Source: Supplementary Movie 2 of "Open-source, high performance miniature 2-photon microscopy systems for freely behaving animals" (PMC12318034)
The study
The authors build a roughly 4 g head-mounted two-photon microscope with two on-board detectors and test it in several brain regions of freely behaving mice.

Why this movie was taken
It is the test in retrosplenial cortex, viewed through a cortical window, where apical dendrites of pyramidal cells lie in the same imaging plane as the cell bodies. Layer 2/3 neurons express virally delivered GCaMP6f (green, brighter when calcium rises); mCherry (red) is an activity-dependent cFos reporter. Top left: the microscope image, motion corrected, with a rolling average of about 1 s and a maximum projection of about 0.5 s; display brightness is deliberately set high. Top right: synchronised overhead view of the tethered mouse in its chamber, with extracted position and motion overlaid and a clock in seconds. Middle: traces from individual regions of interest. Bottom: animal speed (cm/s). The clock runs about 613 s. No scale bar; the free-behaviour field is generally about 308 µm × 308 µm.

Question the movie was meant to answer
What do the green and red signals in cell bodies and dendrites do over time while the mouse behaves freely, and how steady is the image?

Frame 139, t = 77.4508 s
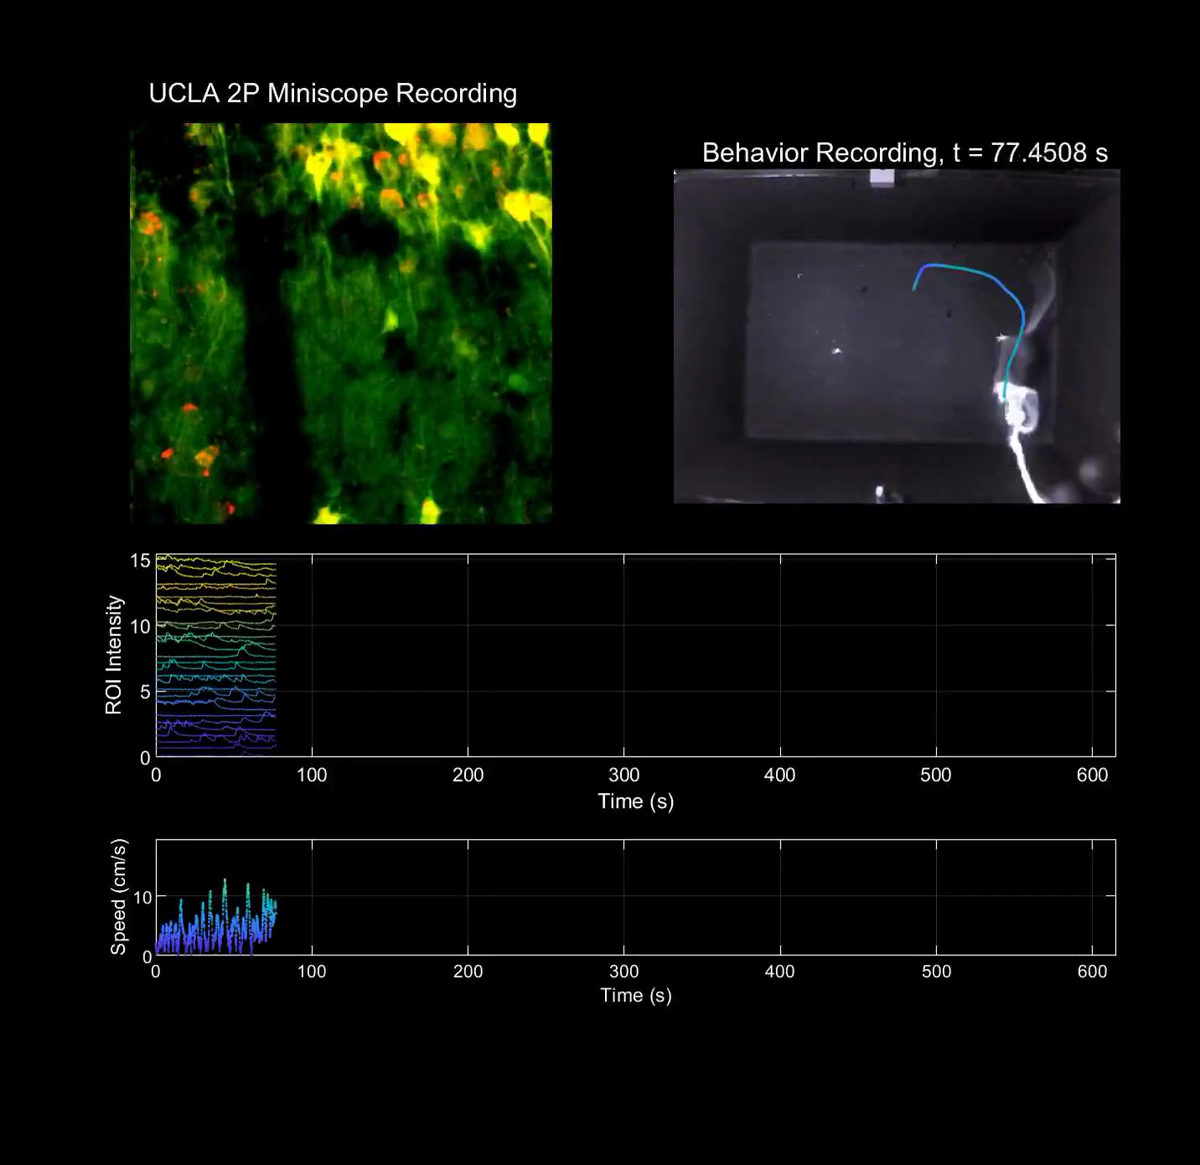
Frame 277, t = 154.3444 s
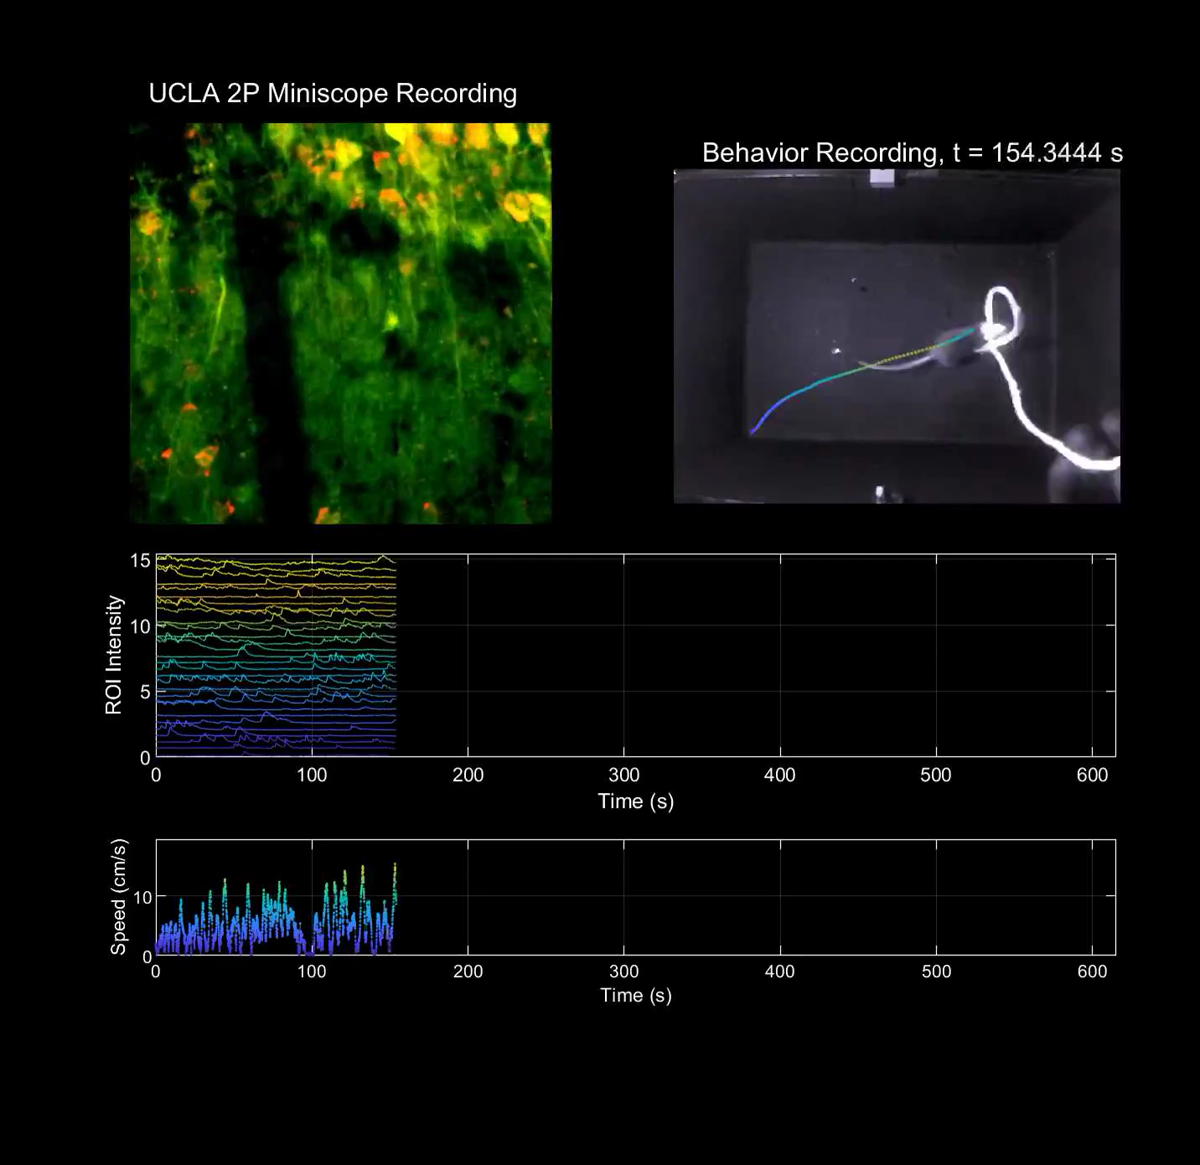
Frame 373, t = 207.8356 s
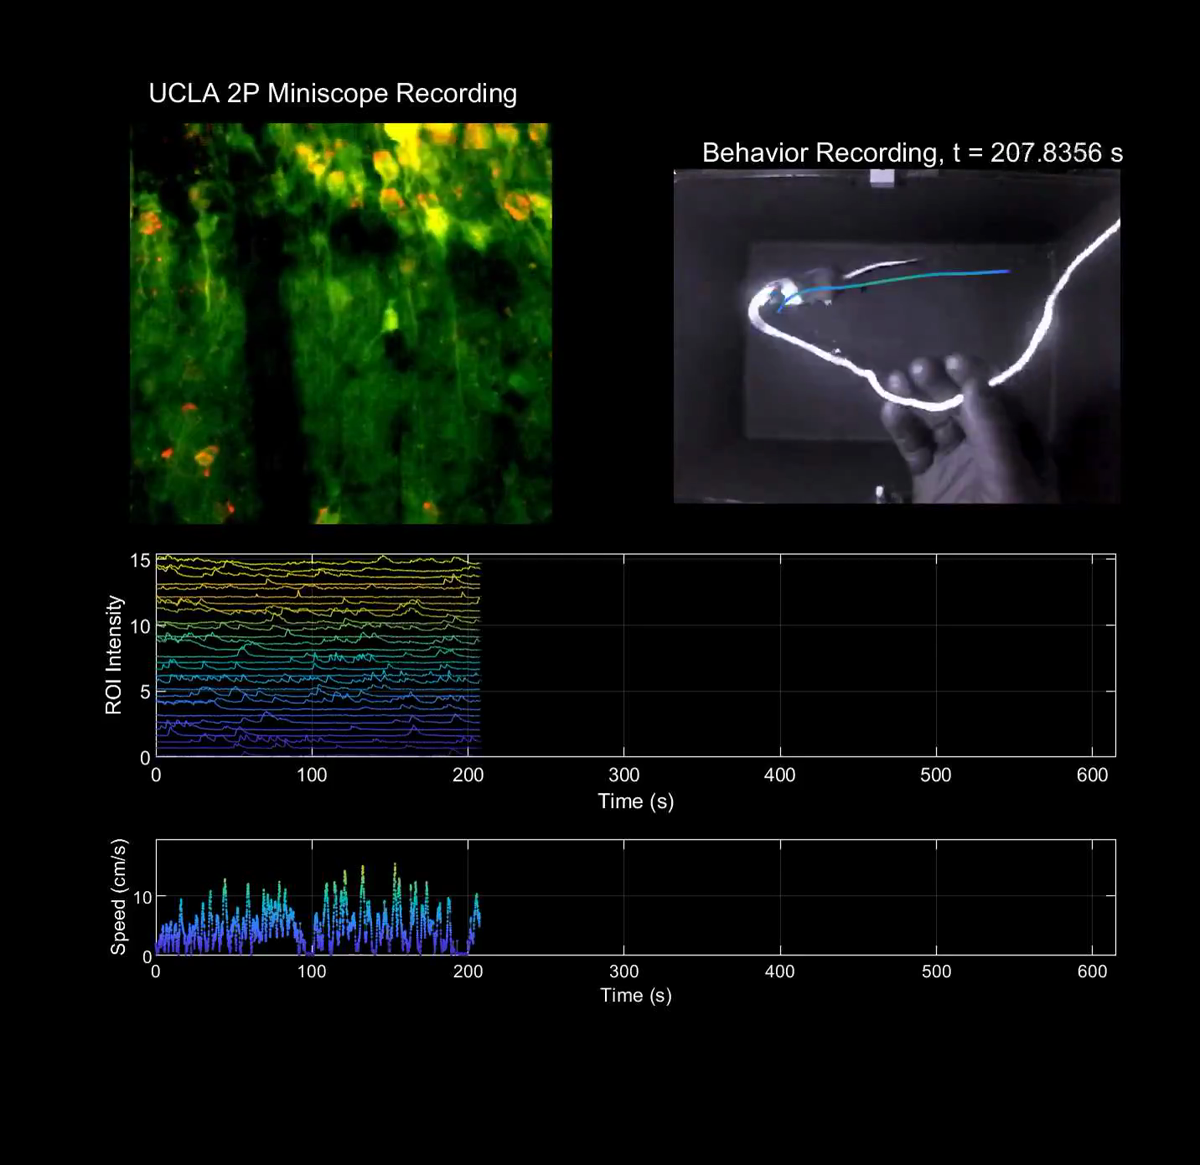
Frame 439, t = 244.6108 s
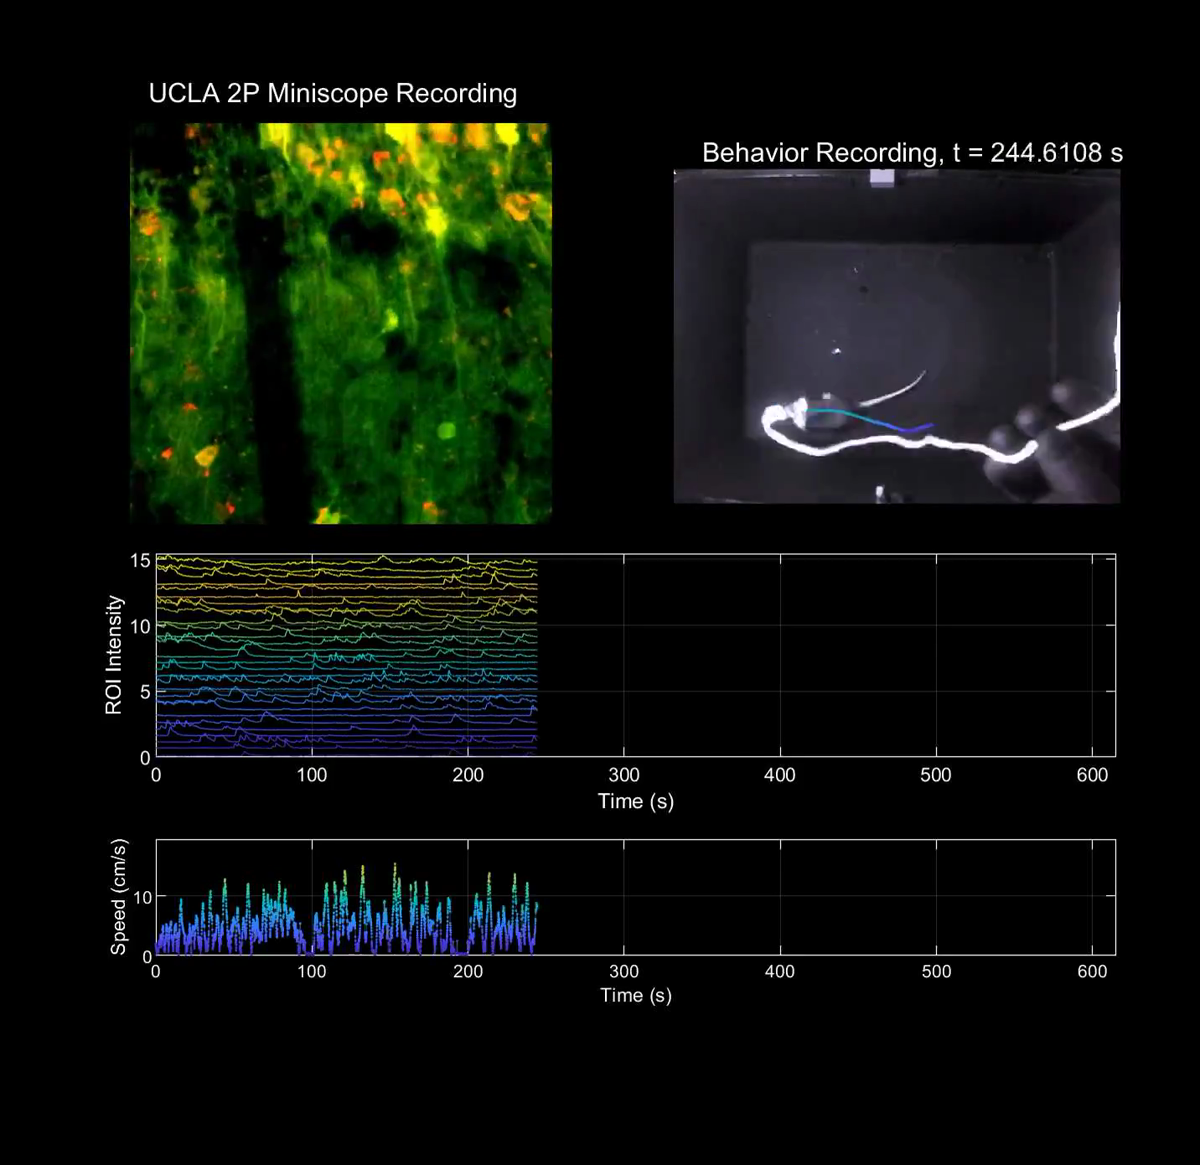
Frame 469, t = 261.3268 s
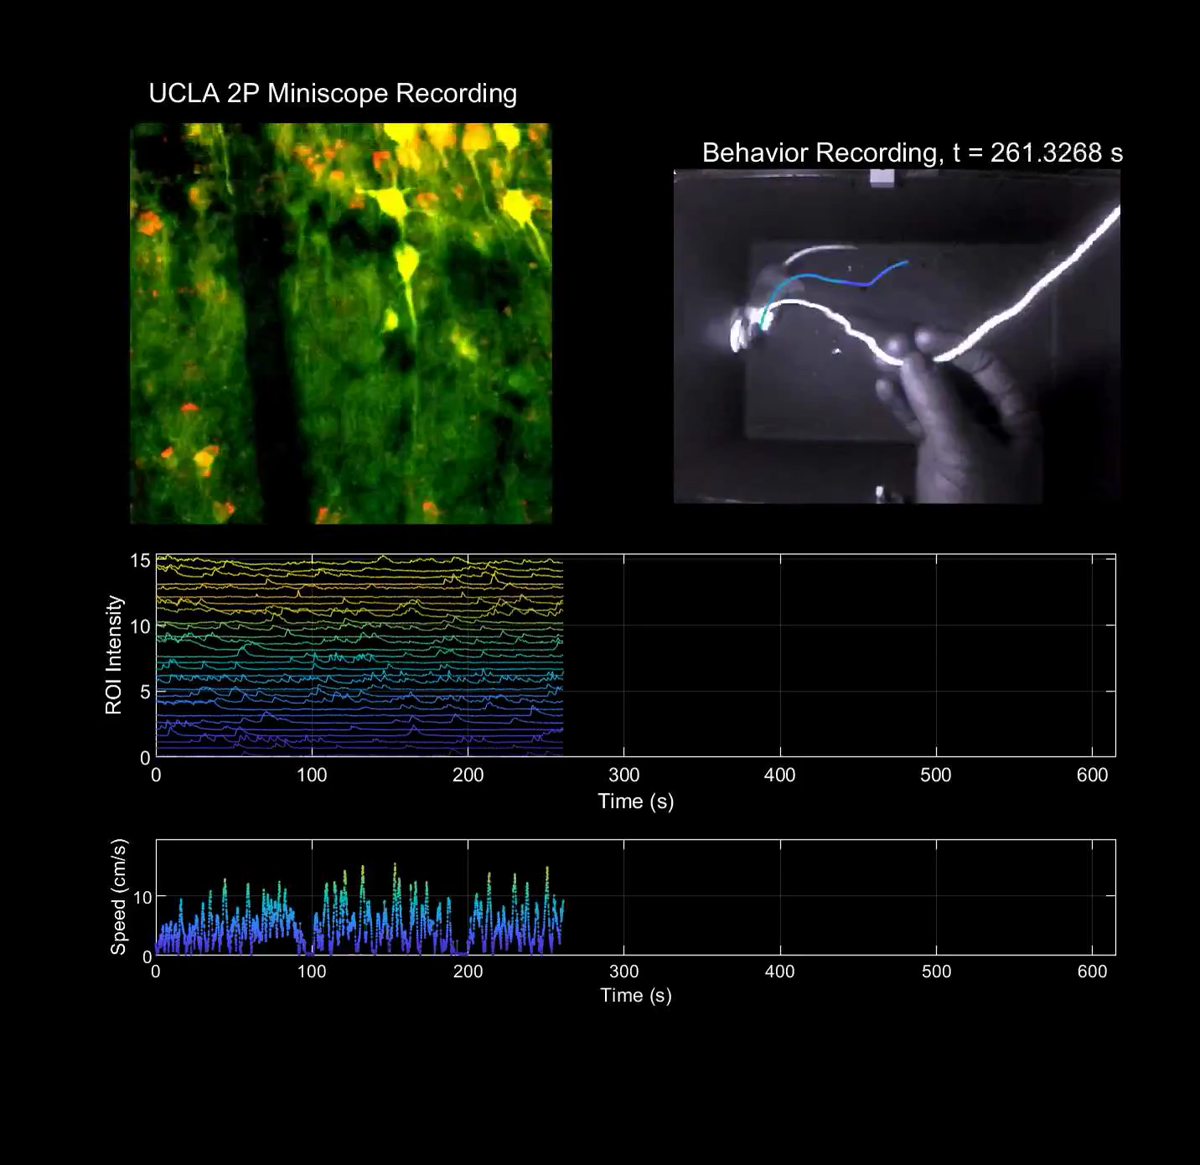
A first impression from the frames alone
Three cells may fire in the same slow order on five occasions. The noted onset times, put side by side, give one order: large cell near 34, 161, 237, 311 and 504-508 s; cell below the layer near 52, 163, 250, 315 and 518 s; star-shaped cell near 57, 175, 256, 319 and 532 s. Lags are about 2-18 s for the first step and 4-14 s for the second. The mouse is at different walls and headings on these occasions, so one place or turn does not explain the order. The notes stress changing partners and did not test for order. The order is not obligatory: the star-shaped cell fires at 386 s without the other two leading, and the middle cell also fires near 415, 480 and 504 s. Minute-scale sequences are known in mouse medial entorhinal cortex; a similar slow sequence here is only a guess. The pattern was picked out afterwards from three frequently active cells, so chance is a serious alternative.

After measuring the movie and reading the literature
Three cells' repeated firing order was probably chance
Three brain cells seem to fire in the same slow order five times in a ten-minute movie, but in the later part of the same session, plotted in the paper, the first cell fires five more times and the order follows none of them within 34 seconds, so it is most likely a coincidence picked out afterwards.

The order holds on five of five occasions in the movie only if ties are allowed, and on none of five later in the same session.

The first reader noticed three retrosplenial neurons that seemed to fire in one slow order: a large cell beyond the vessel (A), a cell below the crowded layer (B), then a star-shaped cell (C). The transients are real: A's dendrite brightens with its soma, and the authors' traces carry the events. The quoted times are nearly right.

The order is looser than reported. A fires only five times. B follows clearly on three; once the two tie within a sample, and once B rises one sample first and fires again 12 s later. The A-to-B lag runs from about zero to 20 s.

Does it beat chance? Taken alone, yes: shifted traces rarely match it (p = 0.002 with B and C locked). But it was chosen afterwards. Searching triples of 38 cells, 7% of shifted sets contain an equally perfect one. With automatic onsets the triple appears only at a 25 s window, where 2-32% of shifted sets contain a perfect triple. Against my reading, the real data hold more perfect triples than most shifted sets at that window. Cells overall show no order bias, and only 3 of 52 lock to A, about chance. The CA1 and dentate movies show no perfect triple, with little power.

The decisive data are in the paper. Fig. 4c plots the first thirty minutes of the recording. Three rows match A, B and C, 21 peaks at r = 0.9999 after one clock scaling of 1.127. Later, A fires five more times; the next B comes 169, 105, 95, 40 and 60 s afterwards. The order holds on none within 34 s, though the same reading recovers five of five in the movie period at 25 s. B-to-C also falls to chance (p = 0.32).

This contradicts a session-long order (Fisher p = 0.008). It cannot alone exclude a coupling that ended: zero of five is also what chance usually gives, and over the whole session the chosen triple stays at 5 of 10, uncorrected p = 0.013 at 25 s but 0.32 at 20 s. Row identity is inferred from timing and later times were read by eye. Cause and position tuning are untested.

Entorhinal minute-scale sequences (PMC10781645) involve nearly all cells; retrosplenial sequences (PMC5557927) follow position. The source passages I read never discuss order. I conclude selected coincidence (about 83%), with transient coupling the main rival (about 12%).

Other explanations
1. Transient coupling that ended after about ten minutes (behaviour, place or arousal). For: small in-movie p for the chosen triple; 5/5 then 0/5; triple excess at 25 s. Against: few other cells join and lags spread over 0-20 s. Cause untested. About 12%.

2. Slow population sequence like entorhinal cortex. Against: A's intervals are 129, 75, 77 and 193 s, order bias is null, few cells lock to A, no held-out repeat. A PCA/phase sort of all cells was not run. About 1%.

3. Place or heading tuning along a route. For: superficial retrosplenial cells can fire in order during movement. Against: the mouse is in different parts of the box at the five A onsets (by eye). Position tuning not mapped. About 3%.

4. Imaging artefact for the transients. Against: dendrite and soma light together; the authors' traces show the same events. Under 1%.

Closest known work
PMC10781645 (opened, passages), nearest: minute-scale oscillatory sequences in mouse medial entorhinal cortex. Same: slow order over tens of seconds, across movement and rest. Different: nearly the whole population, periodic, and reported absent in parasubiculum and visual cortex; here three cells, irregular, no held-out repeat.

PMC5557927 (opened, passages): superficial retrosplenial cells repeat sequences tied to treadmill position during movement, not stillness. Same area and layer; order follows location and involves many cells.

PMC12318034 (source, opened): plots the traces that contradict the order.

PMC13092332 (abstract opening only, not opened): position-correlated retrosplenial cells on virtual tracks.

What is left as new: nothing established.

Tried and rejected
All-triple search: borderline and parameter-dependent. Split-half: triples perfect in the first half succeed on 12% (7 triples, 20 s) or 19% (75 triples, 25 s) of second-half lead events against 6% and 9% for others; this goes mildly against my reading, and may reflect busier follower cells, not tested. Order bias: null. Locking to A: about chance; the two strongest are neighbouring spots above A at x = 200. Held-out B-to-C: 5 of 11 within 23 s, p = 0.32. My straight-line sampling of A's dendrite was misplaced and not used. A was not identified among the movie's plotted rows, but is in Fig. 4c. C's mCherry identity untested: displayed red follows green. Not run: darkness or rest sessions (none available), raw unsaturated data (not available), position tuning, PCA phase sort.

